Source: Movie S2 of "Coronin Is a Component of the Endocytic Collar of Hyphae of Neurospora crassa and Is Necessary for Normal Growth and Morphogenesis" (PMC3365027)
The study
The authors tag coronin (gene crn-1) with fluorescent proteins to see where it is in living hyphae and how it behaves, and separately examine a strain lacking the gene for changes in growth, shape and endocytosis.

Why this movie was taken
It is one of two movies of coronin in normal hyphae (crn-1 not deleted, no drug treatment). Green is coronin fused to sGFP, expressed from the ccg-1 promoter. Red is FM4-64, a dye that stains the plasma membrane and organelle membranes and also reveals the Spitzenkörper (Spk), a body at the hyphal tip thought to act as a supply centre for secretory vesicles. Single panel, both colours merged, laser scanning confocal; the hyphal tip points left. 91 frames. The paper gives scan intervals of 0.5 to 4.5 s for its time-lapses in general; the interval and scale for this movie are not stated.

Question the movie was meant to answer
Where are coronin and the Spk in a living hyphal tip, and does the position or appearance of either change over time?

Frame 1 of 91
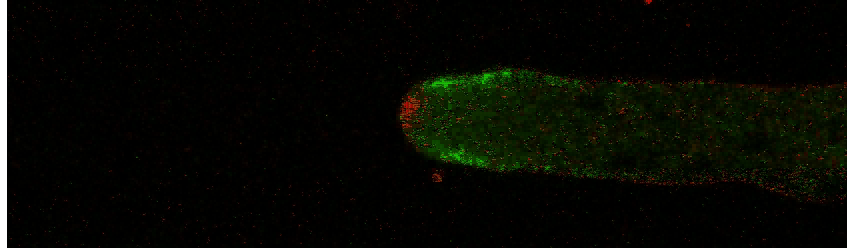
This hypha is organised for tip growth, with secretion and a coronin-rich cortex occupying different zones. In growing fungal hyphae, vesicles carrying wall-building enzymes and membrane gather in the Spitzenkörper and fuse at the apex, while turgor drives the soft tip forward. Behind the apex, actin patches are known to mark a subapical collar where endocytosis is thought to retrieve excess membrane and recycle proteins to the tip. Coronin binds actin filaments and, in yeast, associates with such patches and helps regulate Arp2/3 and cofilin, so it is a good candidate for the collar.

Here FM4-64 is concentrated at the extreme apex, consistent with a Spitzenkörper pressed close to the tip membrane. Coronin-sGFP is strongest in clustered cortical patches along both flanks just behind it, and is scarce at the apical dome itself. The two flanks are probably an optical section through a ring. Weaker coronin fills the cytoplasm, probably an unbound pool that ccg-1-driven expression may enlarge; the darker areas within it are probably organelles that exclude the protein.

The layout suggests a polarised, probably growing tip, but one frame cannot show growth. The movie will test whether the collar keeps its distance from the apex and whether either structure shifts or disperses.

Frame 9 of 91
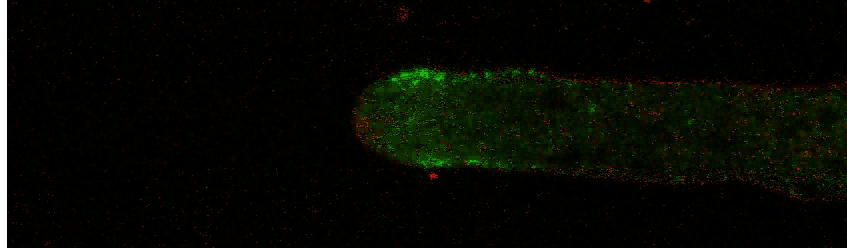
The hypha is growing by tip extension, but growth slows just as its Spitzenkörper fades. The apex has advanced a little under half a hyphal diameter while the older wall and its small bulge just behind the tip stay put. Extension is fastest around frames 6–7, then falls sharply by frame 9. The coronin collar has moved up with the tip. Patches beside the small bulge have weakened, the flanks became more diffuse midway, and bright clusters then formed in what is now the new subapex. This suggests that patches assemble at the front and disassemble behind, rather than sliding as a fixed ring, though single patches cannot be followed.

The FM4-64-stained Spitzenkörper was compact early, then crossed the apex from one shoulder toward the other as it loosened to a weak haze. Because fading starts before the slowdown, vesicles may have been used or dispersed faster than they were supplied. Bleaching alone is unlikely, since staining farther back holds steady. A small focus drift may contribute: one outside particle dims while another brightens.

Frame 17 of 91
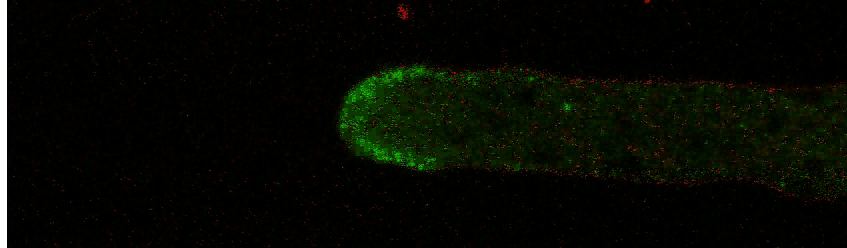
The tip has lost its separation between secretory apex and coronin collar, and it is growing slowly. Extension has already dropped to about a third of its earlier rate as the Spitzenkörper's remaining FM4-64 haze disperses. Coronin patches then appear along both shoulders of the dome from about frame 12, meet across the apex and form a continuous cortical cap, while the older flank patches fade. The apex still creeps forward, and it looks blunter.

Probably the focused vesicle supply failed first, and the actin patch machinery then assembled where secretion had kept it out. If these are endocytic patches, they may retrieve membrane at the apex itself, but the slowdown precedes the cap and does not visibly deepen as it closes. In other Neurospora tips, patch caps likewise go with slow growth and no visible Spitzenkörper [PMC12387980]. The cytoplasm farther back dims slightly, perhaps because coronin is recruited from it.

Outside particles suggest some focus drift. But the hypha keeps its width, and coronin stays a thin rim around a dim interior, so the section still runs through the tip and the cap is real.

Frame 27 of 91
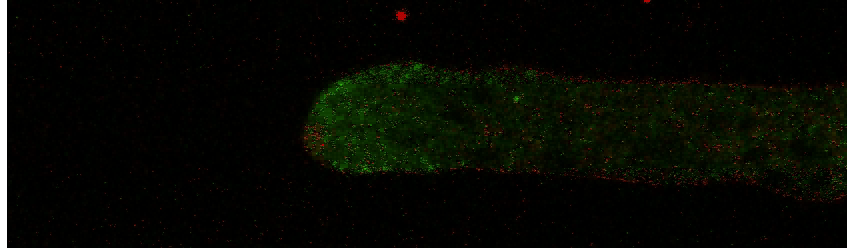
The tip is re-establishing its polarity: a Spitzenkörper reforms at the apex as the coronin cap breaks up. Coronin thins over the apex first, just as faint FM4-64 signal appears there. The dye then condenses into a distinct apical body in a coronin-free gap, loosening slightly by the end. This supports mutual exclusion between the two zones, though coronin's early retreat means the visible Spitzenkörper need not be what clears it.

The new Spitzenkörper sits off-axis, toward the flank that carries a larger, older bulge far behind the tip and away from the small bulge nearby. The dome becomes skewed that way, as expected if vesicle delivery directs expansion. Extension averages about 60% of its initial rate, with its fastest phase around frames 24–26, just as the body condenses. A slight swelling is left behind the tip, probably a record of the less focused growth.

The collar is not yet rebuilt: coronin remains mostly on the opposite shoulder, with weak flank patches. The cytoplasm brightens little, so the movie barely shows where the cap's coronin goes.

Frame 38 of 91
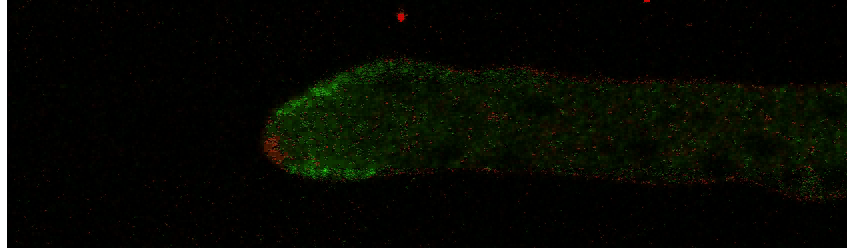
The hypha has rebuilt its polarised tip: coronin again lines both flanks behind a coronin-poor apex, and extension continues at the partly recovered rate, about 0.4 hyphal diameter over this interval. The opposite shoulder brightens into a tight band first, around frames 28–31; the bulge-side patches reach full strength a few frames later. The opposite band then extends forward along the new wall as its rear dims. This fits renewed patch assembly near the front, while the dimmer interior suggests recruitment from the cytoplasm.

The Spitzenkörper is unstable, and growth rises and falls with it. FM4-64 condenses at frame 31, loosens to a faint haze around 35 and condenses again at 38, still off-axis toward the bulge side. The tip advances fastest at the two condensations and slowest near the haze, so vesicle supply and extension probably pulse together. The tip tapers toward the bulge side, leaving a longer coronin-lined slope opposite and a broad swelling behind.

Coronin did not re-cap the apex during the haze, so a brief loosening is insufficient to collapse the zones.

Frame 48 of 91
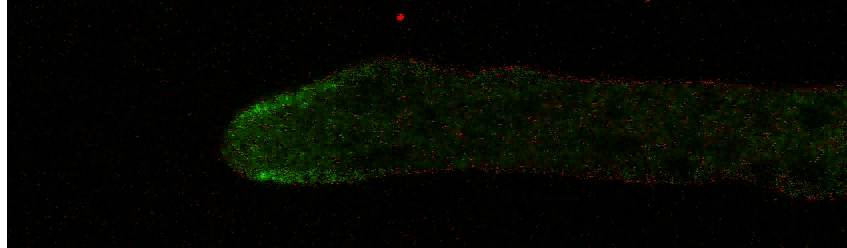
The hypha keeps extending, about 0.4 of a diameter, although its Spitzenkörper is mostly dispersed; the pulsing continues in weaker form. The off-axis FM4-64 body fades to a haze within a few frames, briefly regroups around frame 45 as a smaller, dimmer body at the apex, then is barely detectable by the end. The tip slows around frames 41–43, while the dye is dispersed, and speeds up again at 45–47, after the small body gathers. Continued growth suggests that vesicles still fuse at the apex without a large visible store. Staining farther back and the outside particle both stay steady, so dye loss or a focus shift is unlikely to explain the fading.

The coronin collar keeps pace on both flanks: bright clusters arise on newly made shoulders while coronin dims along the rear of the long slope, again fitting turnover rather than a sliding ring. The apex remains coronin-poor, though faint coronin now approaches it along the opposite shoulder.

The tip is rounder and its bulge-side wall runs nearly parallel to the hypha, so the earlier skew is easing, probably because secretion is less one-sided.

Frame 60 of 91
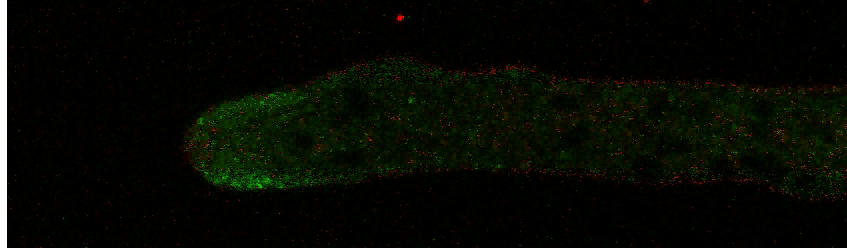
The hypha keeps extending with both zones intact, even though its Spitzenkörper never re-forms as a stable body. FM4-64 forms a faint haze at the apex, gathers into a small, weak body near the tip membrane around frames 54–55, loosens again and ends as a patchy apical signal. The apex advances about a third of a hyphal diameter in one clear pulse: slow near frame 50, fast at 53–55 as the small body gathers, slow again by 58. Even a weak store therefore seems to mark the moments of greatest vesicle supply.

The coronin that was approaching the apex at frame 48 did not begin another cap: it draws back first, widening the coronin-poor dome. Tight clusters then appear further forward on both shoulders, before becoming broader and more diffuse by the end. This again suggests patch renewal keeping pace with new wall.

Growth now runs nearly along the hyphal axis, so the opposite shoulder slopes less steeply. A small coronin-bright spot in the cytoplasm moves forward at about the tip's own rate, perhaps an internal compartment carried by cytoplasmic flow.

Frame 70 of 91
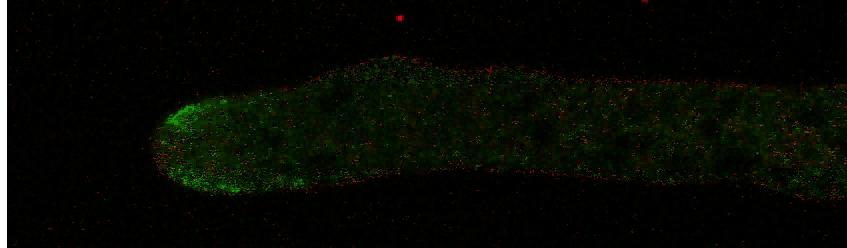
The hypha extends about a third of a diameter over this slightly shorter interval, while coronin reorganises from one diffuse collar into another further forward. Clusters tighten on both shoulders of the tip, then weaken first on the swollen flank, leaving a bright focus on the bulge side. Both flanks become diffuse before a dense cluster appears close to the apex on the swollen flank's shoulder, as coronin dims along the older wall behind. This again fits assembly at the front and loss at the rear, and shows that the two flanks need not renew together.

FM4-64 gathers briefly at the apex around frames 61–63 as a small, loose patch, probably a weak Spitzenkörper, then spreads and ends as a sparse signal tilted toward the bulge side. The tip is fastest during that gathering and stays slow for most of the rest, so extension still pulses with the visible vesicle supply. Coronin encroaches on the apex without closing a cap, so focused secretion probably persists.

The small cytoplasmic spot stalls and fades while the tip advances, weakening my suggestion that flow carries it.

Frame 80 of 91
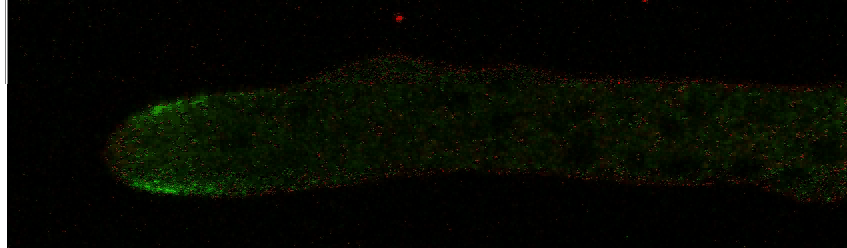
The hypha pulls its secretory apex clear of coronin again and grows faster on average, a little under half a diameter over this interval, about four fifths of its initial pace. The bright clusters on both flanks stay almost fixed beside the wall while the tip advances past them, then become diffuse. Coronin's encroachment therefore ends by outgrowth and patch turnover, before any compact Spitzenkörper is visible.

FM4-64 then gathers as a crescent under the apical membrane, condenses by frame 78 into a small bright body close to the growth axis, and scatters again by the end. This strong return shows that the dye was not lost; vesicle gathering and dispersal is more likely. The tip advances fastest as the crescent appears, around frames 76–77, then almost pauses at 78–80. A burst of supply and extension may have spent the visible store, although the outside particle flickers here, so focus is less steady than before.

Coronin is weakest and most diffuse while the Spitzenkörper is compact; tight bands return further forward on both flanks as it disperses, reaching slightly nearer the apex on the bulge side.

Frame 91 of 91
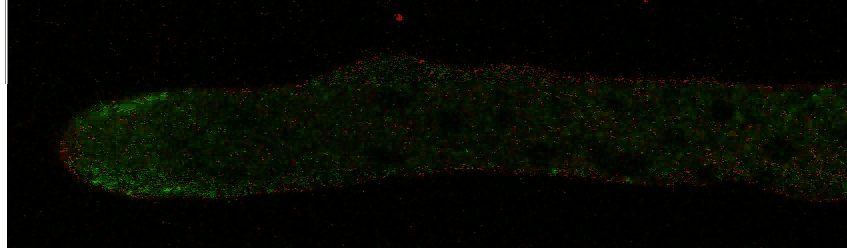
The hypha ends with its two zones still separate: FM4-64 outlines the apex as a thin crescent, and diffuse coronin lines both flanks behind it. The apex gains about 0.4 hyphal diameter, mostly in the last five frames. A compact Spitzenkörper forms at the apex by frame 81, while the tip is slow, and appears bright through 84.

Focus clearly changes here: outside particles vanish at frames 82–85, the tip looks shorter, and by 85 coronin spans it behind the apex, as if the section grazed the cortex. That supports a subapical ring, but the apparent stop of the tip then is largely a change of plane. Comparing frames 81, 86 and 91, which share a focal plane, growth did continue, slowly at first and then near the initial pace. By 86 the compact body is gone. Stored vesicles may have been released into that faster extension, but uncertain focus makes this weak evidence.

At 86–88 distinct coronin patches line both shoulders, brightest on the bulge side, and weak coronin reaches the dome. It thins as extension continues, without a bright cap. Overall, coronin is a renewable collar that follows the tip, whereas the visible Spitzenkörper is intermittent.

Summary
This hypha grows by adding membrane and wall at its apex, where FM4-64 marks the Spitzenkörper, while a coronin collar lines the flanks just behind. In other fungi such collars consist of endocytic actin patches; endocytosis was not measured here. The scan interval is unstated, so times are frame numbers.

The tip advances a little over three hyphal diameters. Growth is fast until about frame 7 as the Spitzenkörper loosens, then drops to about a third. Only afterwards, over frames 12–17, does coronin cap the blunter apex. By frame 27 coronin has cleared from the apex, an off-axis Spitzenkörper has formed and growth has partly recovered, skewed toward that side. The collar is rebuilt by frame 38.

From frame 38 to 91 both zones persist. Coronin clusters appear on new shoulders and fade along older wall, suggesting patch turnover rather than a sliding ring. From about frame 19 to 78 extension is pulsed, with a fast phase roughly every seven to eight frames. The visible Spitzenkörper gathers near most fast phases and disperses between them.

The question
The movie answers the location question clearly. Coronin forms a subapical cortical collar on both flanks, and the Spitzenkörper lies at the coronin-poor apex (frame 1; the zones are again separate at 70 and 91, with weaker FM4-64).

Both change. Coronin spreads into an apical cap by frame 17, after Spitzenkörper loss, then returns to the collar by frame 38. The Spitzenkörper shifts across the apex, condenses and disperses repeatedly; it is compact at 31, 38 and 78, and barely detectable at 48. The cap looks like an episode rather than the rule: tips of established hyphae in the companion coronin movie keep their collars.

Why they change is answered only partly. One hypha shows sequence, not cause. Staining farther back stays steady, so dye loss does not explain the fading, and an outside particle stays sharp over most of frames 22–71. Focus drifts early and clearly jumps at 82–85, so the last Spitzenkörper readings are weak, and a single section cannot prove a complete ring.

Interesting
Tip speed and apical FM4-64 rise and fall together (correlation about 0.55, frames 19–78), with fast phases near frames 25, 32, 39, 47, 54, 62 and 77; a fast phase near 72 has no clear body. Vesicles may arrive in bursts that feed extension, and pulsed hyphal growth is known from other work [PMC7389182]. Confidence is moderate, assuming evenly spaced frames. Growth never stops while the store is invisible, so some vesicles probably fuse without being stored. Fast volumetric imaging of a secretory vesicle or exocyst marker, with tip speed, would test both.

The slowdown precedes the coronin cap. The cap is therefore more likely a consequence of failing secretion than its cause, as suggested for patch caps in young Neurospora tips [PMC12387980], but one episode cannot settle it. The wall swells where the tip was near capping (compare frames 17 and 48), probably recording lost growth focus; whether older bulges mark earlier episodes is a guess. Longer recordings, and transient block of secretion or of actin, could test the order and match each cap to later wall shape.

The two flanks renew coronin separately: around frame 67 only the bulge side holds a bright focus, and by frame 70 the swollen flank does. Local growth or membrane tension may set patch assembly on each side. The asymmetry is clear, but the mechanism is a guess. Imaging coronin with fimbrin or Lifeact in three dimensions, with FRAP on each flank, would compare local turnover with wall expansion.

